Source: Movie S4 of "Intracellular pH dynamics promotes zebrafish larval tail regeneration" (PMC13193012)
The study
The authors amputate the tails of 3-day-old zebrafish larvae and test what intracellular pH does in regeneration, partly by using EIPA, a drug that inhibits Na+/H+ exchangers.

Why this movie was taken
It is the drug-treated example in a neutrophil-tracking experiment, to be compared with a tail in 1% DMSO. An anaesthetised Tg(mpx:dendra2); Tg(cdh1:cdh1-tdTomato) larva in 200 µM EIPA is filmed after amputation. Orange is mpx:dendra2, marking neutrophils; grey is cdh1-tdTomato, marking cell membranes. Single panel, side (sagittal) view; each frame is a maximum projection of a spinning-disk confocal stack (2-3 µm sections), registered over time. One frame every 2 min, clock (hh:mm) 00:00 to 03:58, at room temperature. Scale bar 50 µm.

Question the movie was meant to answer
How do neutrophils behave in the amputated tail during the first 4 h when Na+/H+ exchange is inhibited?

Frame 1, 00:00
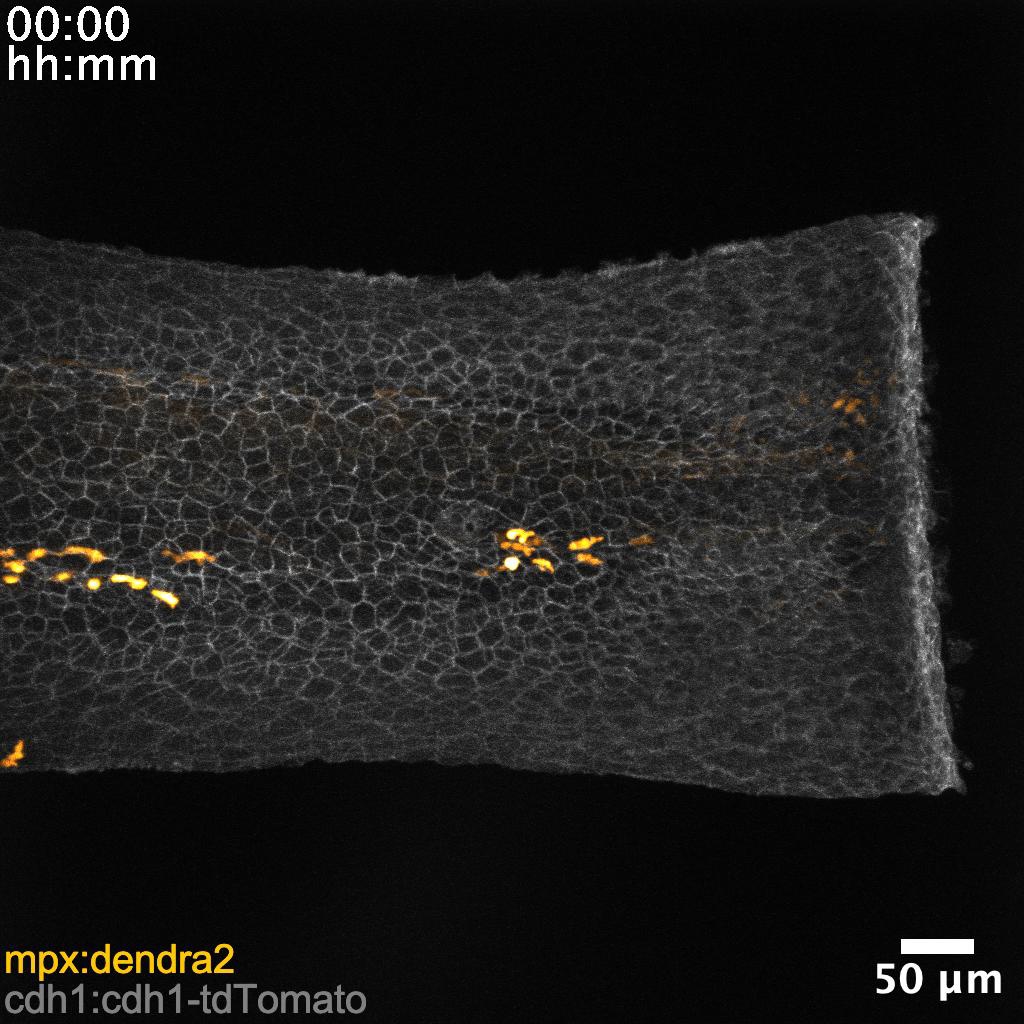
The system is the cut tail of a zebrafish larva: a thin epidermis, outlined by E-cadherin, wrapped around the notochord, muscle, vessels and fin-fold mesenchyme. At this age many neutrophils are held in the caudal haematopoietic tissue, ventral to the notochord. In other tail-wounding work, hydrogen peroxide, lipid mediators and chemokines from damaged tissue draw them to the cut within minutes to hours, where they clear debris and microbes, and many later leave. Crawling depends on actin-driven protrusion, and in other cells Na+/H+ exchangers support this by exporting acid and keeping the cytoplasm alkaline. EIPA therefore tests whether neutrophils can still mobilise, navigate and stay at the wound, though it could also act through the epidermis that sends the signals.

At the start, the epidermis is a continuous sheet of polygonal cells, with E-cadherin signal densest along the cut, where the sheet has probably contracted or folded. The bright mpx:dendra2 neutrophils lie in two ventral groups, one at the trunkward edge of view and one roughly 180-280 µm from the cut. Some are round and others elongated along the body axis, so some may already be moving. Fainter signal about 40 µm from the cut could be deeper neutrophils or autofluorescence, so early arrival is unproven.

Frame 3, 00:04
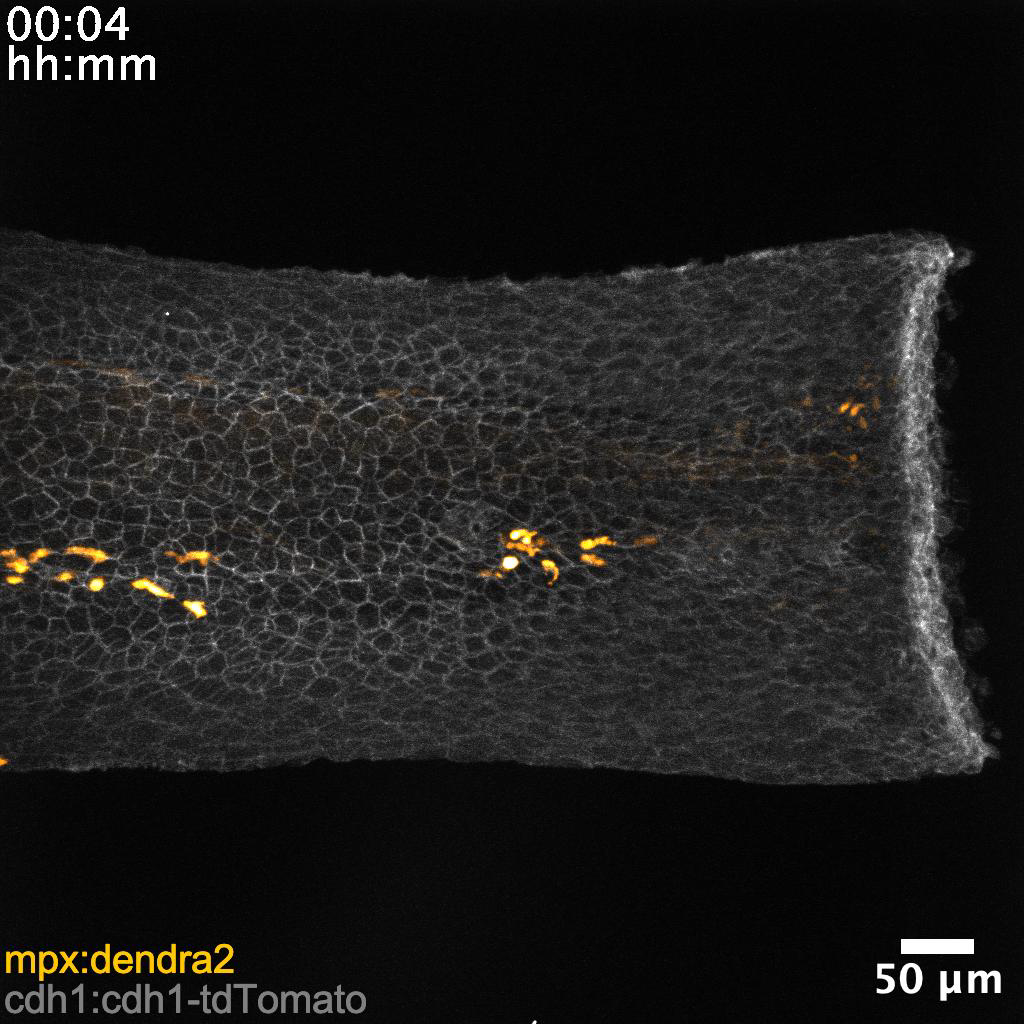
Some neutrophils are already crawling, so Na+/H+ exchange inhibition, if this is the EIPA tail, has not abolished motility. The two leaders of the trunkward group advance about 15-22 µm toward the cut in 4 min, roughly 4-5 µm/min, while round and elongated neighbours stay nearly still. This argues against tissue drift and suggests that only a subset has been activated. In the group nearer the cut, one cell bends into an arc and another moves forward slightly, but most remain clustered. A neutrophil at the ventral fin margin instead slips trunkward out of view, so movement is not uniformly wound-directed. The fainter cut-side signal shows no clear migration.

The epidermis is responding faster. Both corners of the stump move tailward and inward, narrowing the cut edge from about 390 to 350 µm as its E-cadherin-rich band thickens. Actomyosin contraction and cell movement are probably drawing the sheet together over the wound, although passive fin recoil could contribute.

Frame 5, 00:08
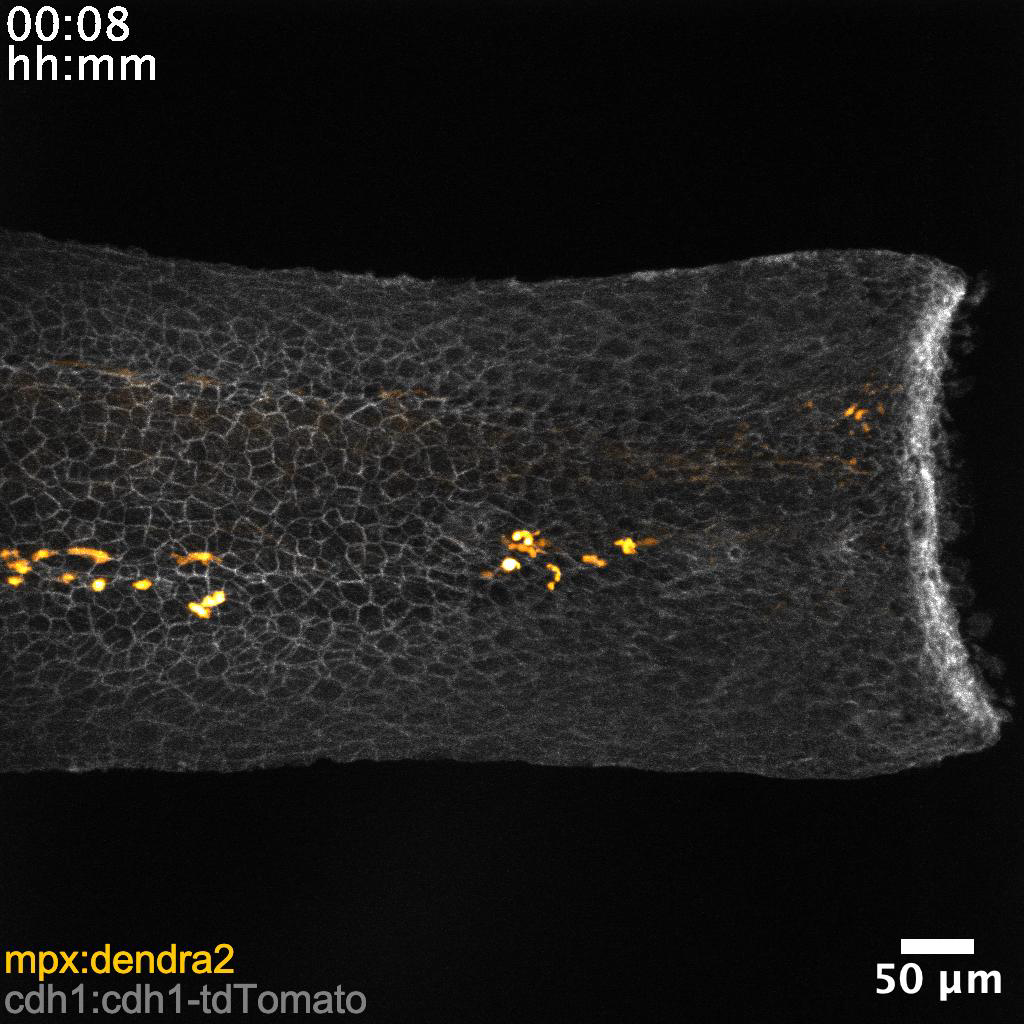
Neutrophil recruitment is gaining momentum in a few cells. In the trunkward group, a rear neutrophil closes on the leader by 00:06, and by 00:08 the two lie side by side. The follower has covered about 30-40 µm, or 7-10 µm/min, depending on whether it overtook. A round cell remains where it started, so the earlier elongated "second leader" was probably two overlapping neutrophils. Nearer the cut, one neutrophil advances about 20 µm toward the wound and changes from elongated to compact and lobed, as expected of repeated protrusion and rear retraction. Most neighbours barely move, so readiness to respond still differs between cells, and fast, wound-directed crawling is possible in this tail. Cut-side cells show no independent migration.

The epidermis keeps closing: both corners sweep inward, shortening the edge from about 350 to 315 µm while its centre hardly advances. The brighter E-cadherin band probably reflects cells packing and folding there, consistent with purse-string-like contraction, though tension is not measured.

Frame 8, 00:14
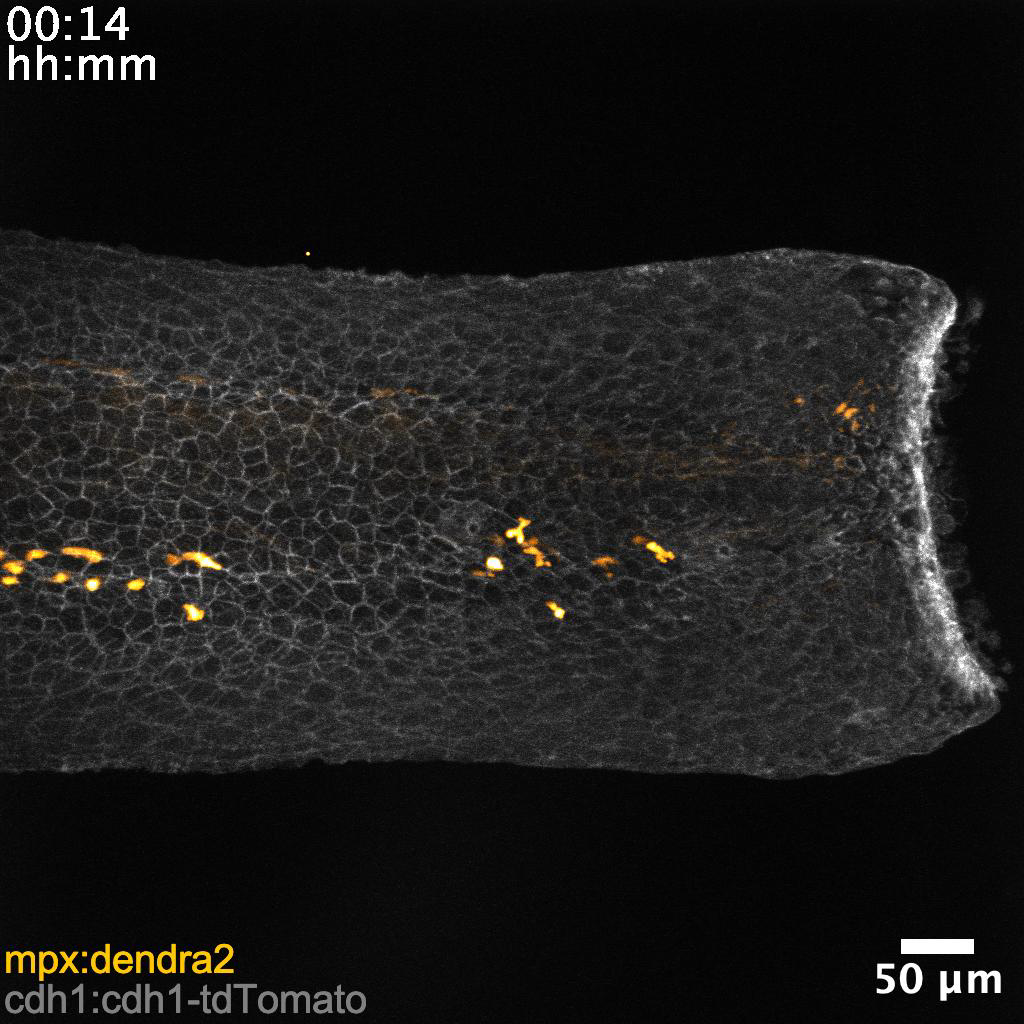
Neutrophils remain motile, but they spread in different directions, so "gaining momentum" now looks too strong for the previous interval. The lead neutrophil nearer the cut keeps advancing, covering about 25-30 µm relative to the surrounding tissue, roughly 4-5 µm/min. The arc-shaped cell behind it rounds up, re-elongates and crawls about 24 µm into the ventral fin, across rather than toward the wound. In the trunkward group, the pair separates by 00:10: one stays put while the other crawls dorsally to rejoin an elongated neighbour. Protrusion and retraction therefore work, but directional guidance is uneven; random searching, local cues and a weak wound signal could each explain this. The cut-side signal keeps its pattern and shifts only with the tissue, favouring autofluorescence or stationary cells over new arrivals.

The epidermis still closes, but more slowly, its edge shortening from about 315 to 285 µm. Small rounded outlines appear behind its centre and dark patches near the dorsal corner, probably from cell rearrangement or swelling.

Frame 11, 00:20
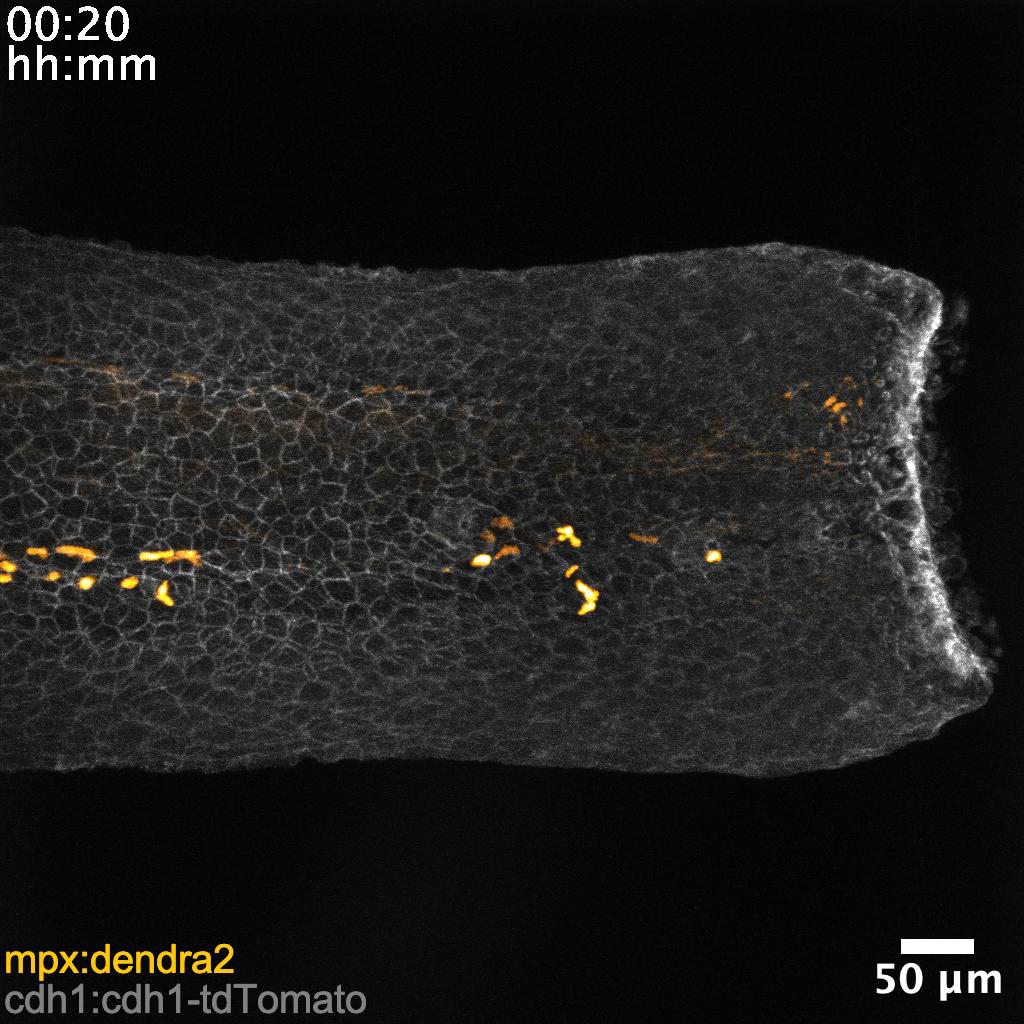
Neutrophils nearer the cut now migrate toward the wound more persistently, so at least part of this group can sense direction and sustain crawling. Relative to the tissue, the lead cell gains about 40 µm in 6 min (about 7 µm/min), fastest at first, then rounds up roughly 145 µm from the cut; it may be pausing to repolarise. A dorsal neighbour follows at a similar speed, elongating and then becoming lobed. Another cell, probably a dimmer, deeper one, moves ventrally and meets the fin neutrophil, whereas the round cell at the rear stays put.

The trunkward group remains in place, and one member turns back dorsally and trunkward. A wound cue that weakens with distance could explain this contrast, as could differences in activation or confinement.

The epidermal edge shortens only slightly, to about 275 µm, so rapid closure is ending. Behind its centre, rounded outlines enlarge around dark interiors, suggesting swelling or loosening cell packing. Any link to inhibited Na+/H+ exchange is speculative.

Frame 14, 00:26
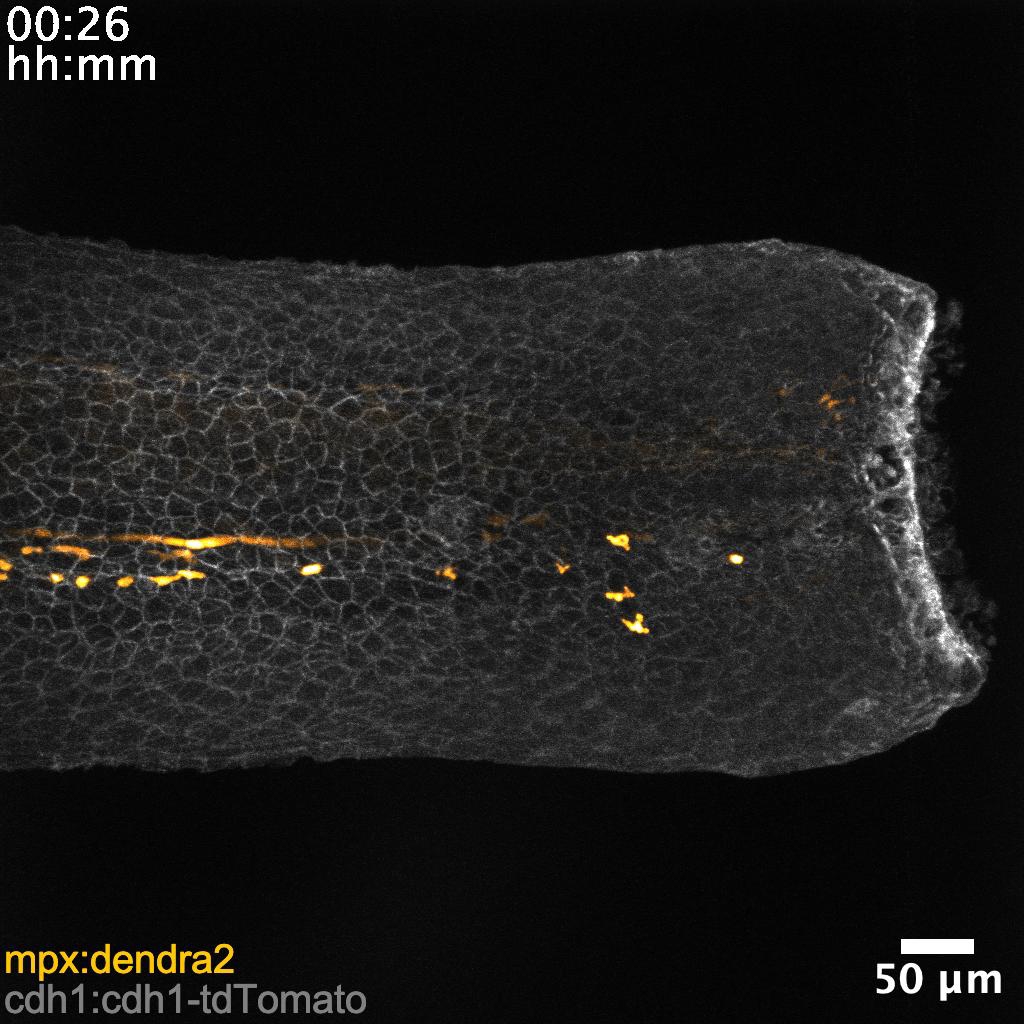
Neutrophils nearer the cut are still converging on the wound, now along several routes, so wound-directed crawling persists in this tail. The dorsal follower advances about 34 µm (5-6 µm/min). The fin neutrophil and its companion, merged at 00:20, separate by 00:24 and travel about 25-40 µm mainly tailward, so the fin detour did not prevent reorientation. The leader pauses, gains roughly 14 µm, then pauses again about 125 µm from the cut, consistent with intermittent repolarisation.

Trunkward, a streak roughly 150 µm long appears only at 00:26. It is probably a neutrophil swept along a vessel while the stack was acquired; protein leaking from a ruptured cell is another possibility. The rear round cell vanishes from its place, and a bright cell appears about 110 µm trunkward. If they are the same cell, that displacement is too fast for crawling and suggests transport toward the body, the direction of venous return, but identity is uncertain.

The wound edge barely shortens, while dark, rounded spaces behind its centre enlarge, extending the apparent swelling or loosening.

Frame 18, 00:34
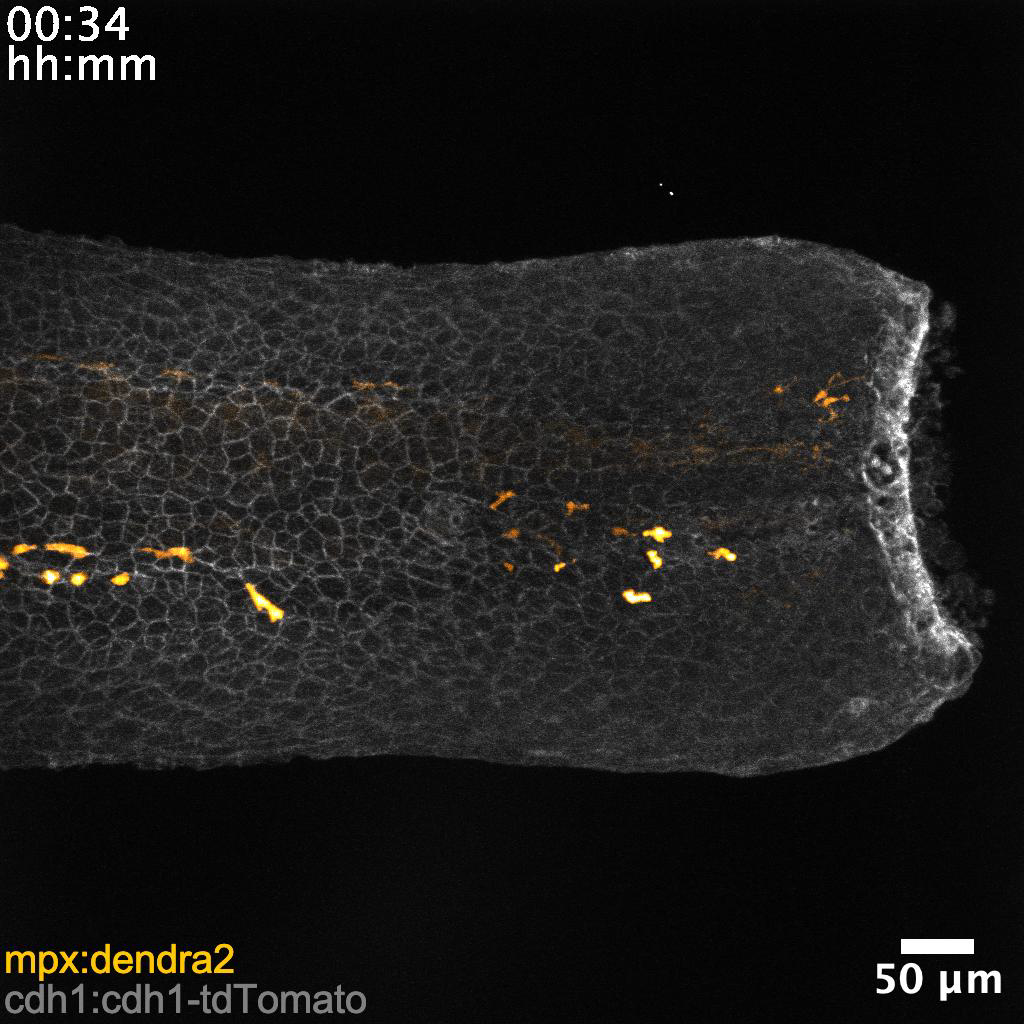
A neutrophil from the trunkward group has now left its niche, so mobilisation is spreading beyond the cells nearest the cut. It elongates and crawls obliquely into the ventral fin, covering about 55-60 µm in 8 min (7 µm/min), evidence of strong, sustained polarity. Several round neighbours stay put.

The streak and the bright cell tailward of it are both gone by 00:28, which fits brief vascular transport better than leaked protein. Dimmer, probably deeper neutrophils gather behind the cut-side group, one advancing roughly 40 µm.

Guidance remains uneven. The dorsal follower gains about 27 µm, but the leader stalls, and the two fin neutrophils both turn dorsally, one advancing and the other drifting back trunkward. Competing local cues or a shallow wound gradient could explain this.

The signal near the dorsal cut resolves into fixed, thinly branched shapes, favouring a resident stellate cell or autofluorescence over arriving neutrophils. The epidermal edge barely shortens, and its dark spaces no longer enlarge, so the apparent swelling is not progressing steadily.

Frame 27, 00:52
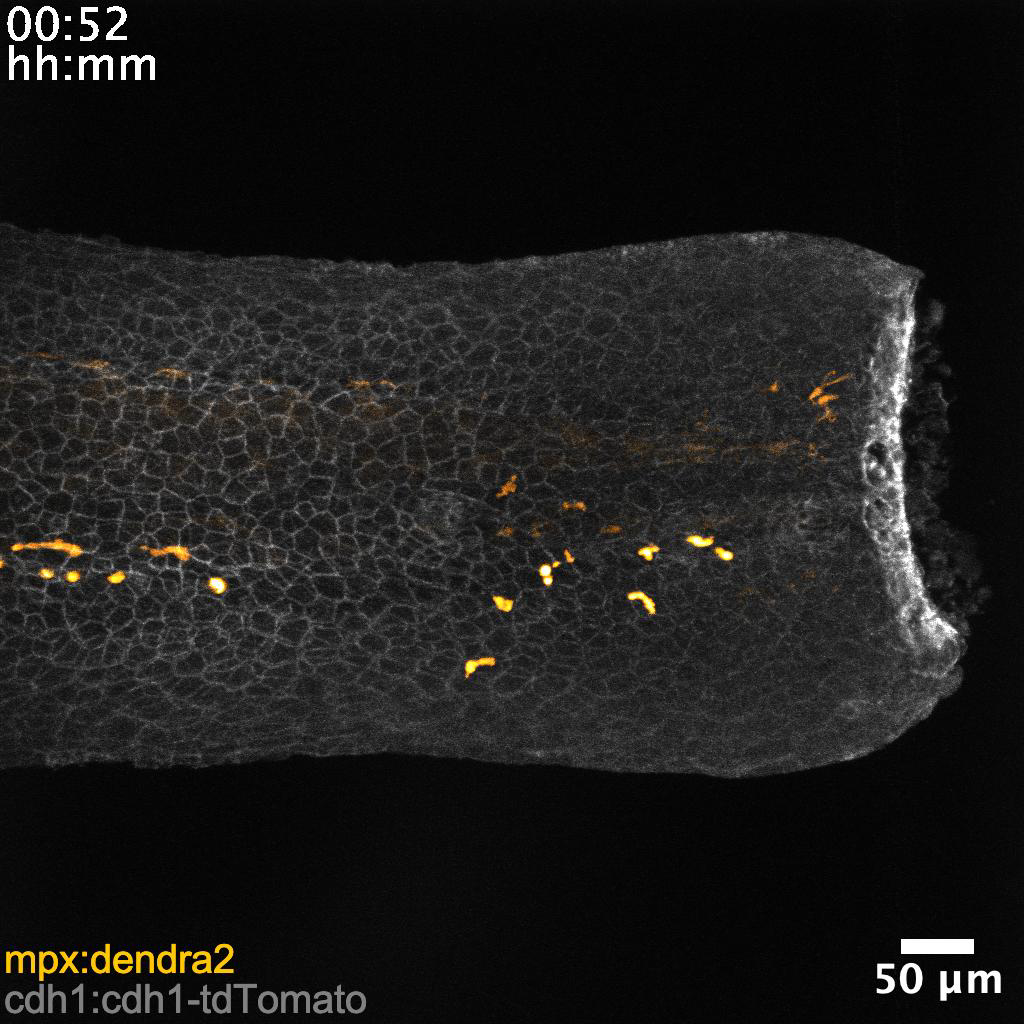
The trunkward neutrophils now migrate more persistently than those near the wound. The cell seen leaving its niche at 00:34 was probably two overlapping neutrophils: its outline branches at 00:36, and by 00:40 two cells crawl apart in the ventral fin. Each then covers about 115-120 µm tailward in 12 min (roughly 10 µm/min). This shows that fast, polarised crawling is possible in this tail, and it weakens the idea that distance from the cut alone explains the earlier immobility.

The cells ahead mostly stall. The leader remains about 125 µm from the cut, while the dorsal follower pauses until about 00:46, then advances roughly 35 µm to join it. Local cues, tissue barriers or disturbed guidance could hold them, but only the control can implicate EIPA. Dimmer cells scarcely move.

Another bright neutrophil moves the opposite way, about 65 µm trunkward along the ventral vessels from 00:38 to 00:46. By 00:48 it is gone and a round cell lies some 115 µm farther trunkward, just tailward of the niche. Venous transport toward the body would fit, though their identity is not proven.

The epidermal edge has passed its narrowest and now spreads, from about 265 to 290 µm, so contraction is giving way to relaxation or unfolding; its dark spaces persist.

